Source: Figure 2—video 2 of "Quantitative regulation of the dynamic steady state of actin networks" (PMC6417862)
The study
The authors rebuild branched, lamellipodium-like actin networks from purified proteins, without cells. Bar-shaped patterns printed on glass are coated with a nucleation promoting factor (human WASp-pVCA) that activates the Arp2/3 complex. They test how actin density, network width and the concentration of ADF/cofilin, an actin-binding protein, affect the networks.

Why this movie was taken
It compares three pattern widths with 200 nM ADF/cofilin in the mix; a companion movie shows the same widths without it. The mix also holds actin monomers, profilin, Arp2/3 complex and capping protein, in a chamber a few µm deep. Red is actin (Alexa-568), green is ADF/cofilin (Alexa-488). Columns: patterns 15 µm (left), 30 µm (middle) and 90 µm (right) wide, each 3 µm in the other dimension. There are four rows; the paper does not explain them, and they are probably repeat examples. Printed clock 0 to 120 min; scale bar 15 µm. The frame interval is not stated.

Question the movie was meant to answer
In the presence of ADF/cofilin, how does the length of the actin network over time compare between patterns of different width?

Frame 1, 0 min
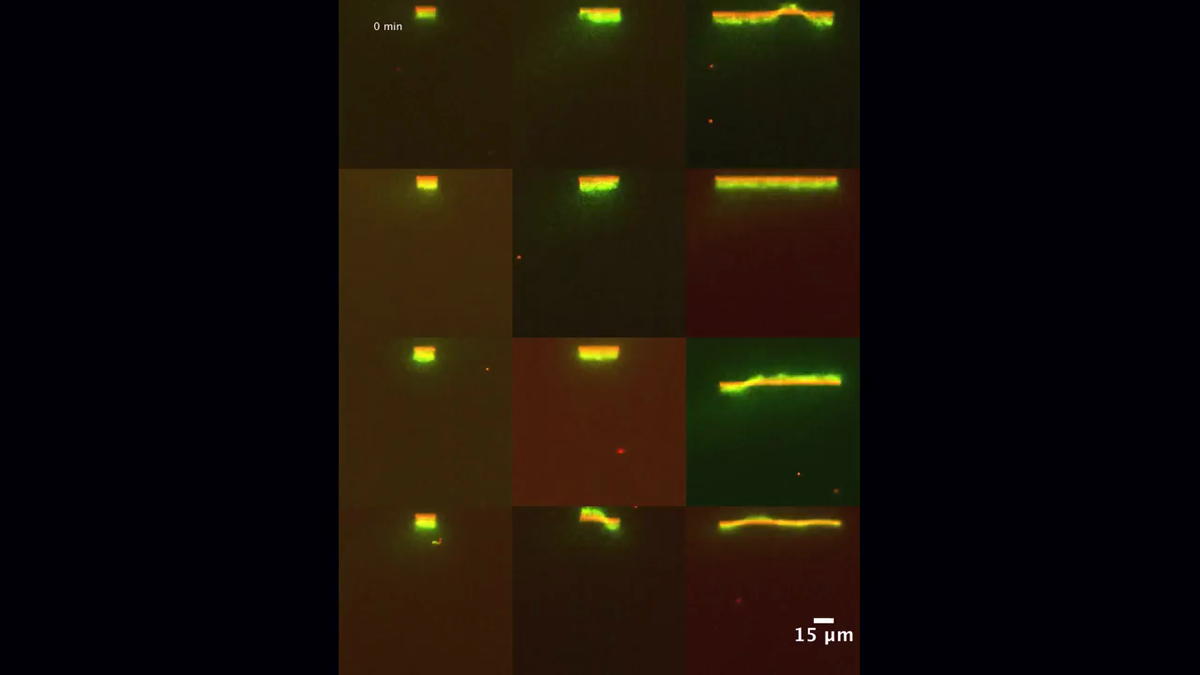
Each bar of surface-bound WASp-pVCA activates Arp2/3 complex, which branches new actin filaments off existing ones, while capping protein keeps those filaments short and the network dense. Growth happens at the bar: profilin-actin adds to barbed ends facing the pattern, so new actin pushes older actin outward, and distance from the bar records filament age. In other work, ADF/cofilin prefers aged, ADP-loaded filaments, which it severs and helps debranch. Network length should therefore reflect a contest between assembly at the bar and disassembly of the older part; the experiment asks whether bar width shifts that balance.

At clock zero assembly is already under way, since every bar carries a network extending only several µm, with no obvious length difference between widths. Age order is already visible: actin signal dominates along the bar, whereas ADF/cofilin is enriched toward the outer, older edge. A diffuse ADF/cofilin haze surrounds several networks, possibly out-of-focus light or small released fragments. Most narrow and medium networks emerge from one side, but one medium and several wide ones switch sides along the bar, probably because small local imbalances decide which way the network is pushed. Disassembly cannot be judged from one frame.

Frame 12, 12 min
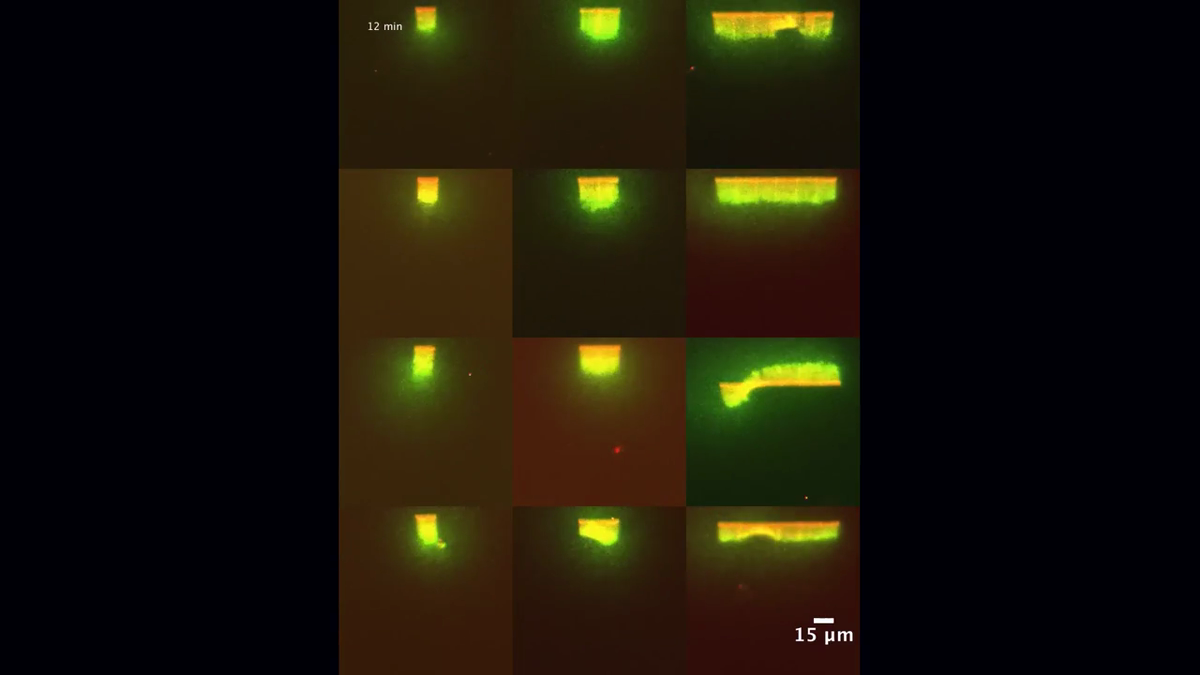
Assembly is outpacing disassembly at all three widths. New actin made at the bars has pushed the older network outward, so most networks have roughly doubled in length or more: narrow and medium ones reach about 17–24 µm, the intact wide ones about 12–19 µm. Wide networks are thus, if anything, slightly behind. In related work without ADF/cofilin, wider networks also grew more slowly because they deplete monomers at the bar [PMC5608943], so any advantage of width would have to come from later disassembly.

The freshest actin remains ADF/cofilin-poor beside the bar, while ADF/cofilin decorates almost everything beyond it, consistent with binding that lags polymerization. Some narrow networks already have faint, diffuse outer ends, perhaps the first loss of actin, but none is shortening.

Most side switches resolve: the minority segments in the top and bottom wide networks and the bottom medium one swing across the bar to join the majority, leaving indentations in the wide networks. The larger part probably drags its mechanically connected neighbour. The third-row wide network stays split.

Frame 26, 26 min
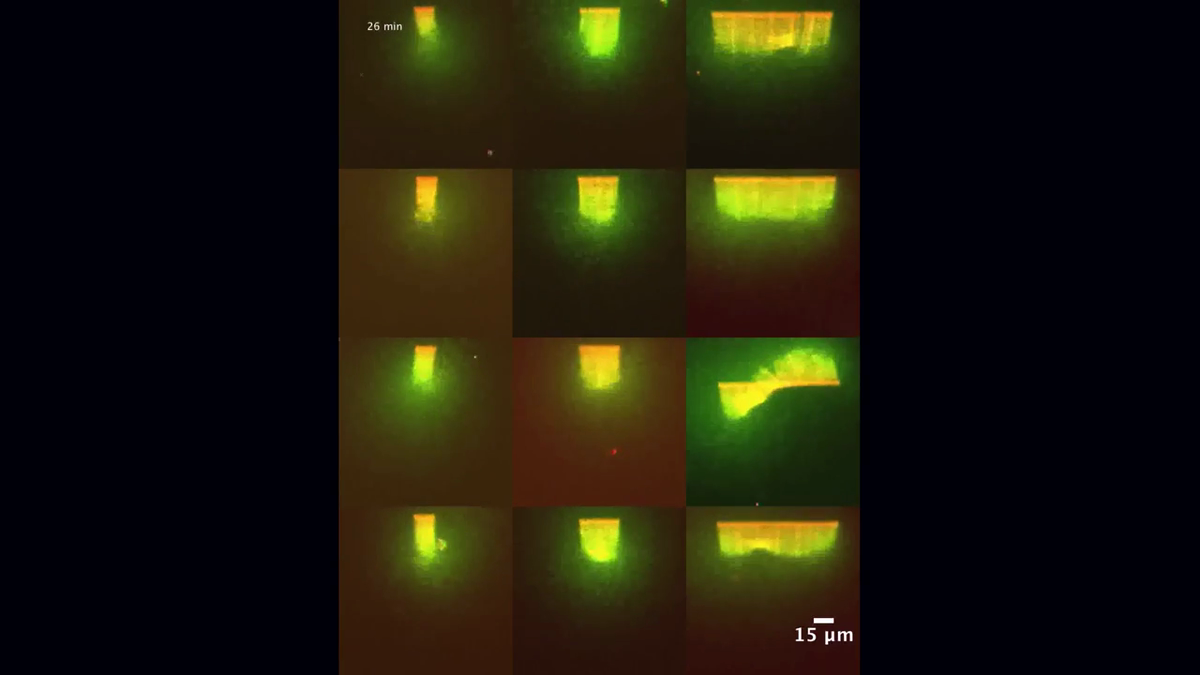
Assembly still extends the wide and medium networks, while disassembly has begun to offset it in most narrow ones, so the first sign of a width effect appears. Wide and medium networks gain roughly 10 µm, reaching about 25–35 µm. Three of the four narrow networks gain less, and the top one thins to a faint, tapered end. The second-row narrow network is an exception, matching the wider ones despite a mottled tip.

ADF/cofilin probably severs and debranches the oldest filaments; the broader ADF/cofilin haze, grainy beyond the second-row medium network, fits released fragments. A narrow network may lose more because most of its actin lies near an edge exposed to fresh ADF/cofilin, whereas a wide one could deplete the local supply. Near the bar, however, ADF/cofilin per actin has dropped by about a tenth at every width, narrow included, so free ADF/cofilin may be falling throughout the chamber, or its dye fading.

The notches in the wide networks move outward with fresh actin behind them, confirming growth at the bar. In the split network, the downward-growing part takes over more of the bar.

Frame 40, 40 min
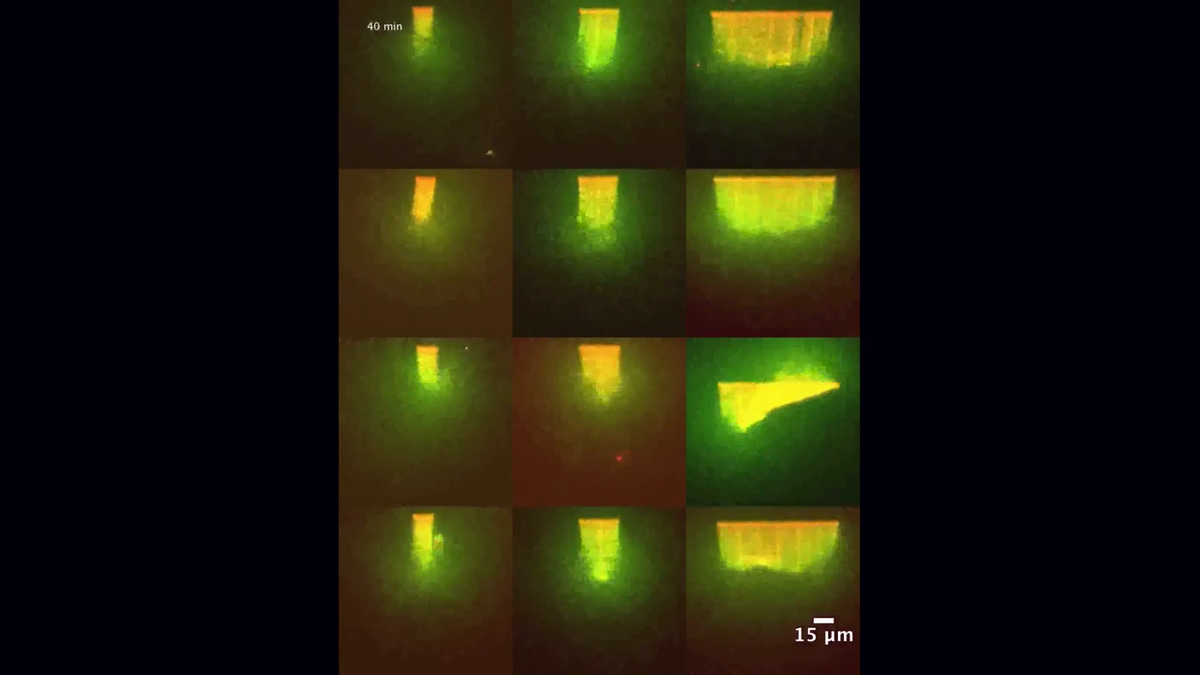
Disassembly now roughly balances assembly in most narrow networks, while wide ones keep growing, so the width effect strengthens. Three narrow networks gain little or nothing, and the top one keeps only about 20 µm of dense actin before fading. The bottom one still lengthens, with a ragged tip. Several narrow networks tilt back and forth together, those in the third row the opposite way, so a weak flow in the chamber probably pushes these slender structures. The intact wide networks add roughly 10 µm, reaching about 35–40 µm. Their notches flatten, probably because older flanks erode while the younger actin behind the notch advances.

Medium networks still reach as far as wide ones, about 40–47 µm, but their outer ends taper and become grainy, especially in the third and bottom rows. This fits ADF/cofilin attacking sides and tip together.

In the split wide network, the downward-growing part spreads along the bar, leaving a wedge whose thin end was captured last. The opposite lobe shrinks to haze, probably because it lost its supply of new actin while ADF/cofilin dismantled it, though some may have been dragged across.

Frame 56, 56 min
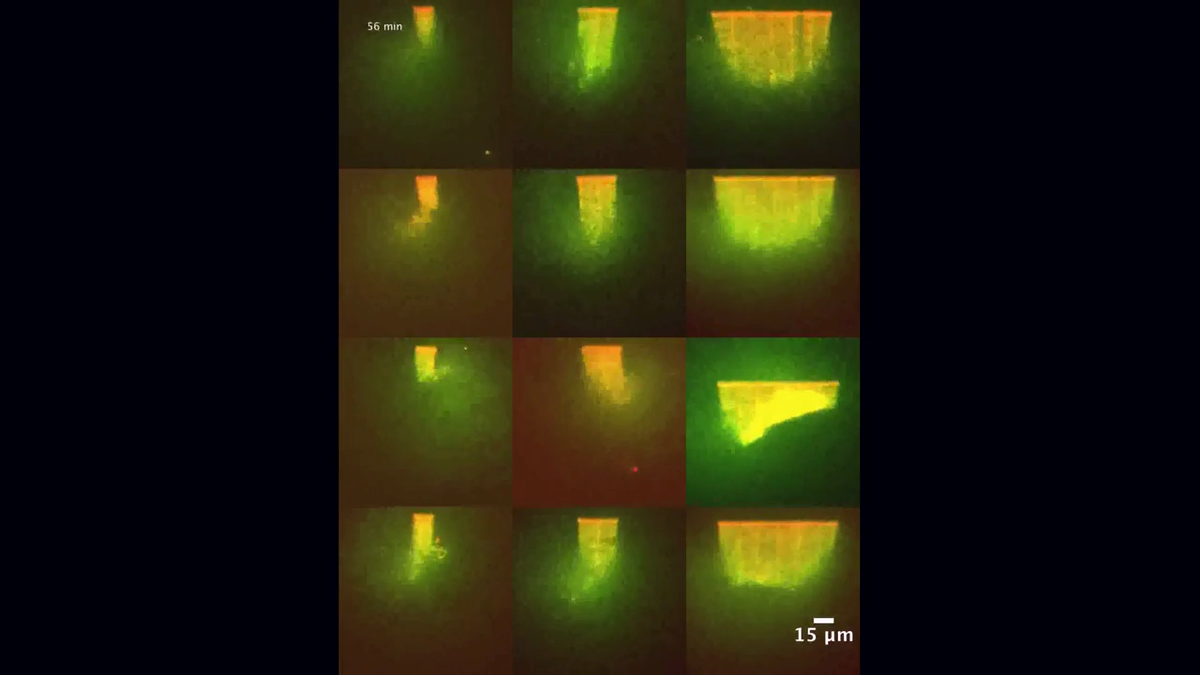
Narrow networks have now reached a rough balance of assembly and disassembly, while wide ones still elongate. All four wide networks gain about 10 µm, the intact ones reaching roughly 45–55 µm. Most narrow networks hold dense actin only within about 20–30 µm of the bar, despite continued supply there.

Disassembly now removes pieces as well as single filaments. The second-row narrow tip thins, then kinks sideways into a loose clump, and the third-row tip swings out and fades. Probably ADF/cofilin severing weakens the mesh until whole sections yield, perhaps helped by a shared flow, since loose ends lean one way except in the third row. Medium networks remain intermediate: the top and second-row ones lengthen with tapering ends, the third bends with little gain, and the bottom one trails off as a faint, curved tail.

Wide networks lose their outer corners, supporting attack from exposed edges. ADF/cofilin per actin rises only about 1.2–1.3-fold from 4 to 20 µm from their bars, against 1.3–1.4-fold in medium and 1.2–1.7-fold in narrow networks, which weakly favours limited supply inside wide ones. In the formerly split network, the opposite lobe has disappeared and less-decorated actin grows along the whole bar, pushing the older wedge outward.

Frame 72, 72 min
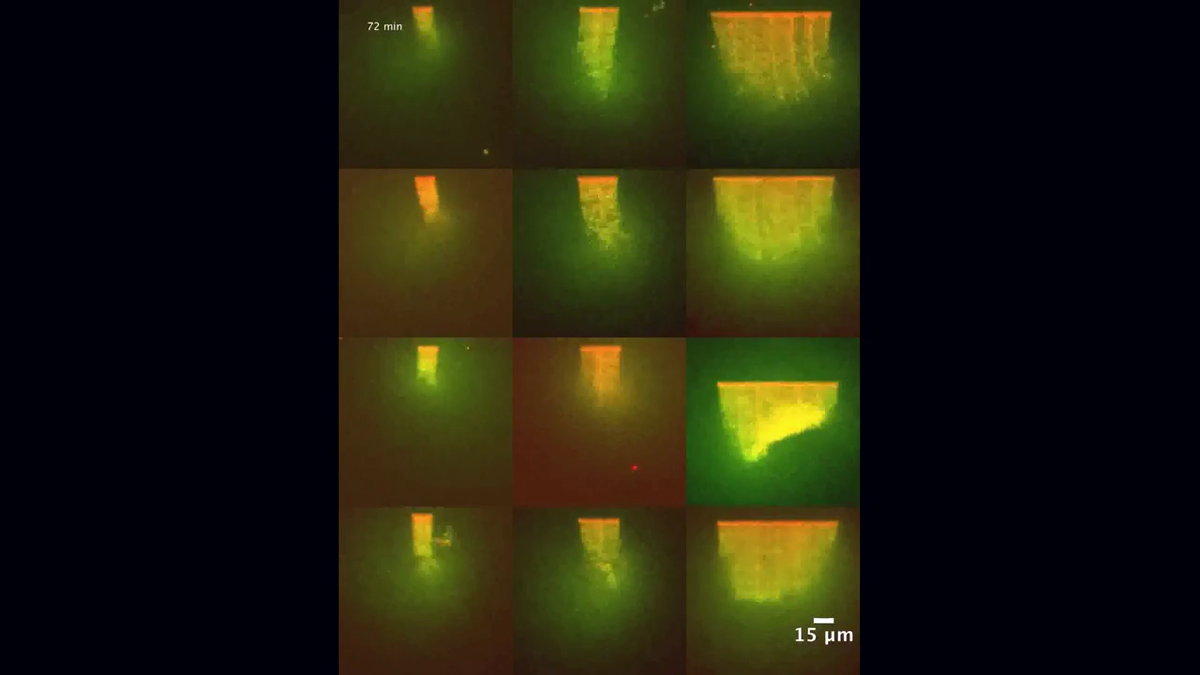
Narrow networks hold their steady state while wide ones keep elongating, so the lengths diverge further. All four wide networks gain roughly 10 µm, the intact ones reaching about 60–65 µm, whereas dense actin in the narrow ones ends about 20–30 µm from the bar. Narrow networks keep their length by shedding their ends: the second-row one loses its kinked clump early and then regrows as a straight strip, and the bottom one loses its faint tail. The curled scrap on the bottom one's side is not shed from it; it lay beside that bar from the start and the growing network caught it.

Medium networks now also break up. The bottom one loses its curved tail and ends in a crooked clump, the second-row one becomes mottled along much of its length, and only the top one clearly lengthens. Probably ADF/cofilin severing thins the mesh until weak sections give way.

Wide networks taper, and the top one's lengthwise streaks, present since early growth, stand out as the mesh between them thins. Interiors stay actin-rich. In the formerly split network, new actin pushes the old wedge outward as its thin end erodes.

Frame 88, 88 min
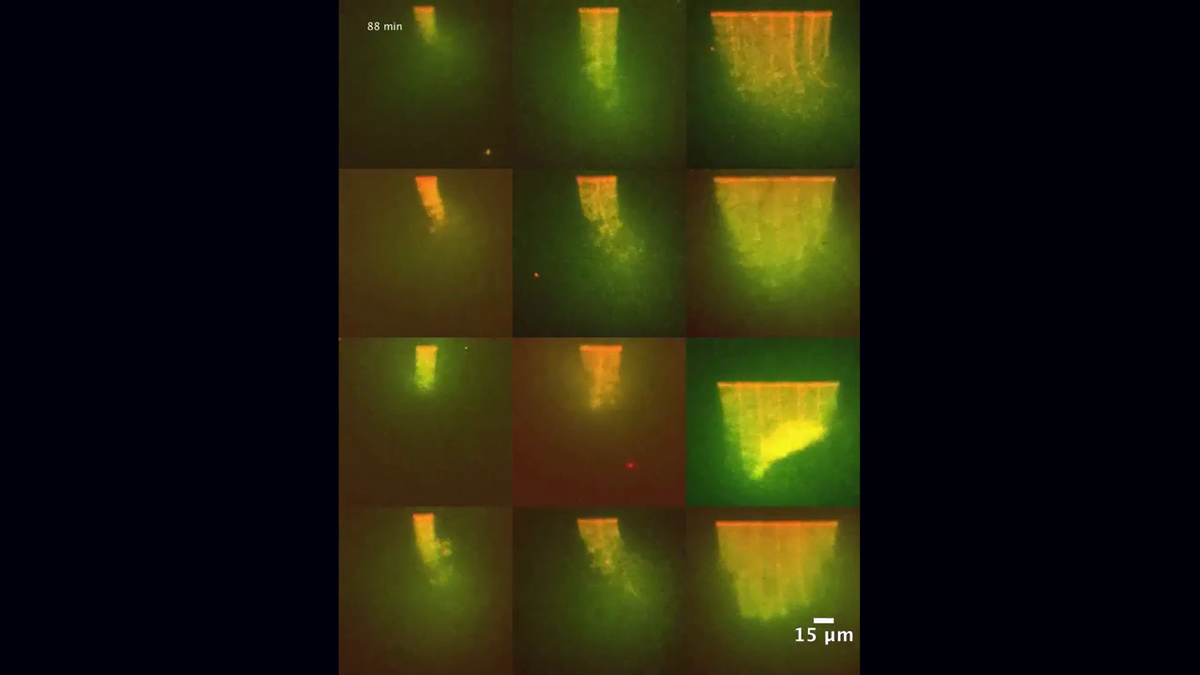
Wide networks still gain length from assembly, while narrow ones hold steady and medium ones approach the same limit by breaking apart. The intact wide networks reach about 70–75 µm, but their far ends thin: the second-row one tapers to a faint tip, and the top one loosens into a grainy mesh crossed by actin-rich lengthwise streaks. Their interiors are therefore being weakened too, probably as ADF/cofilin severing accumulates with filament age.

The second-row medium network shows how sections fail. Cracks open across it, the outer part tilts and crumbles, and loose clumps trail beyond a dense base only about 30–35 µm long. The bottom one likewise frays into a faint tail, whereas the top one holds about 60 µm without further gain.

Narrow networks keep dense actin within about 20–35 µm of the bar, swinging without sustained growth; the bottom one's captured scrap settles against its side. In the formerly split wide network, fresh actin carries the old wedge farther outward, largely intact.

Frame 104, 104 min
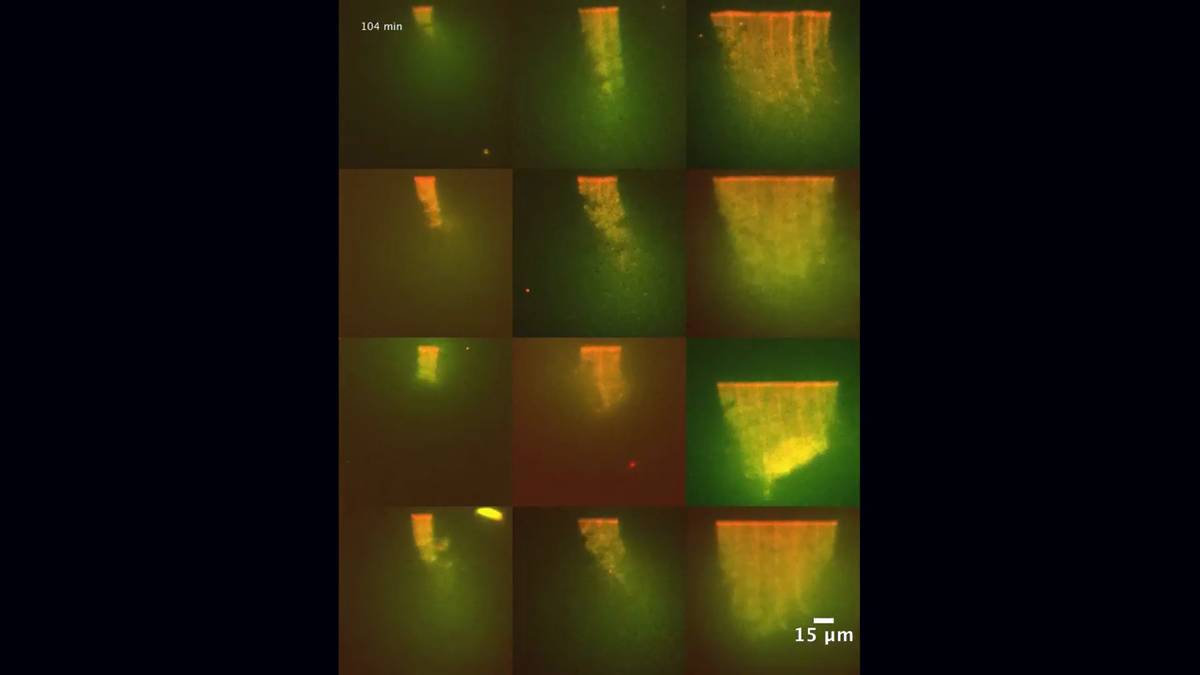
Disassembly is now catching up with assembly even in the intact wide networks, so their lead persists but grows more slowly. They gain only about 5–8 µm, reaching roughly 75–85 µm, as the bottom one's end turns ragged, the second one's blurs, and the top one's outer mesh becomes sparser around persistent actin-rich streaks. Width therefore probably delays the assembly–disassembly balance rather than abolishing it. Faster assembly is not the reason for their lead: actin features near the bar move outward at roughly 0.3–0.7 µm/min in wide networks, against 0.6–0.9 in medium and trackable narrow ones.

Medium networks fail repeatedly: the second-row one sheds its loose clumps, re-extends as a crumbly strip, then thins across its outer part; the top one loses its faint end, and the bottom one most of its tail. Narrow networks remain short, the top one retreating to about 20 µm, so their balance fluctuates.

In the formerly split network, younger actin pushes the old wedge about 10 µm farther outward. A dense actin–ADF/cofilin body drifts in beside the bottom narrow network, perhaps a detached fragment from elsewhere.

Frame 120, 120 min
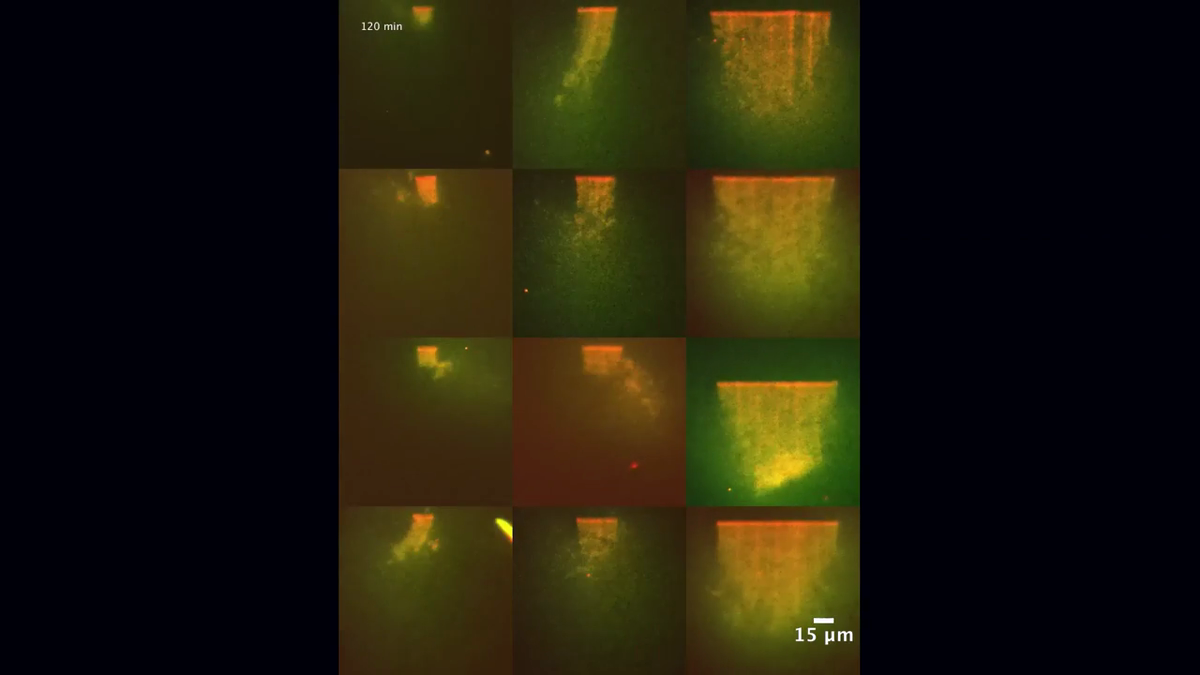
Disassembly now matches or exceeds assembly in nearly every network, and the limit rises with width. The intact wide networks stop gaining, holding about 75–85 µm as their outer mesh thins and blurs, and the top one is also eaten in from one flank close to the bar. The formerly split network is the exception: its old wedge loses its thin tail but otherwise advances another 7–8 µm, about as fast as new actin is added.

Narrow networks mostly fall back to dense bases of roughly 10–20 µm. The second-row one stretches into a thin tail and then loses it, while the third-row one crumbles sideways. Medium networks range widely: the top one bends but keeps about 60 µm, whereas the third frays, swings and breaks into a drifting cloud beyond a base under 20 µm. Many loose ends reverse their lean together near the end, so a shared flow probably helps pull off pieces weakened by ADF/cofilin severing.

Assembly continues: actin features near the bars still move outward at roughly 0.4–0.9 µm/min in nearly all networks, though new mesh is dimmer than before, from dwindling monomer or fading dye. The dense body beside the bottom narrow network turns and drifts away, so it floats free; its lasting compactness suggests an aggregate rather than a shed piece.

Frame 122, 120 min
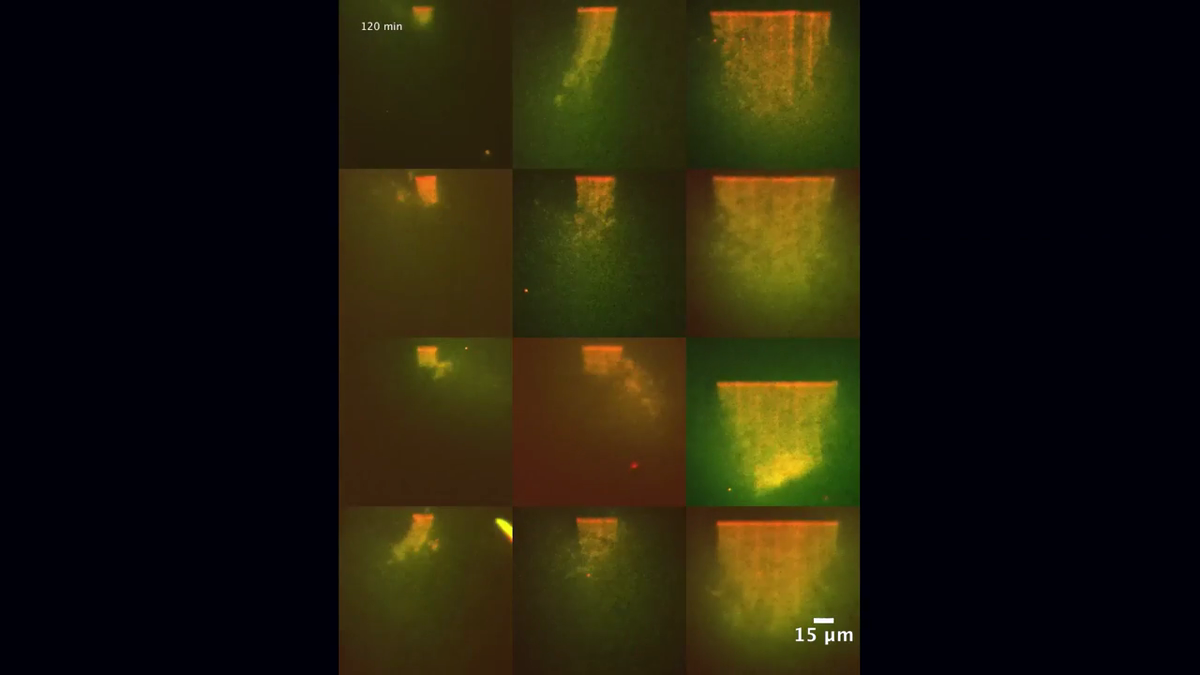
The networks do not visibly change here. The clock stays at 120 min and even the loose fragments, which drifted freely before, keep their positions, so this is probably a repeated final image. It is not evidence that assembly and disassembly have stopped or reached a true steady state.

The end state still answers the question: with ADF/cofilin, wider networks end up longer. The intact wide networks reach about 75–85 µm, medium ones range from a base under 20 µm to about 60 µm, and narrow ones keep dense bases of roughly 10–20 µm, the bottom one's frayed end reaching about 30 µm. All widths started at similar lengths and wide ones grew no faster at first, so the difference probably lies in disassembly. Wide networks may deplete local ADF/cofilin and so postpone severing and breakage. These frames suggest that mechanism but do not measure free ADF/cofilin, and the comparison without it is in the companion movie.

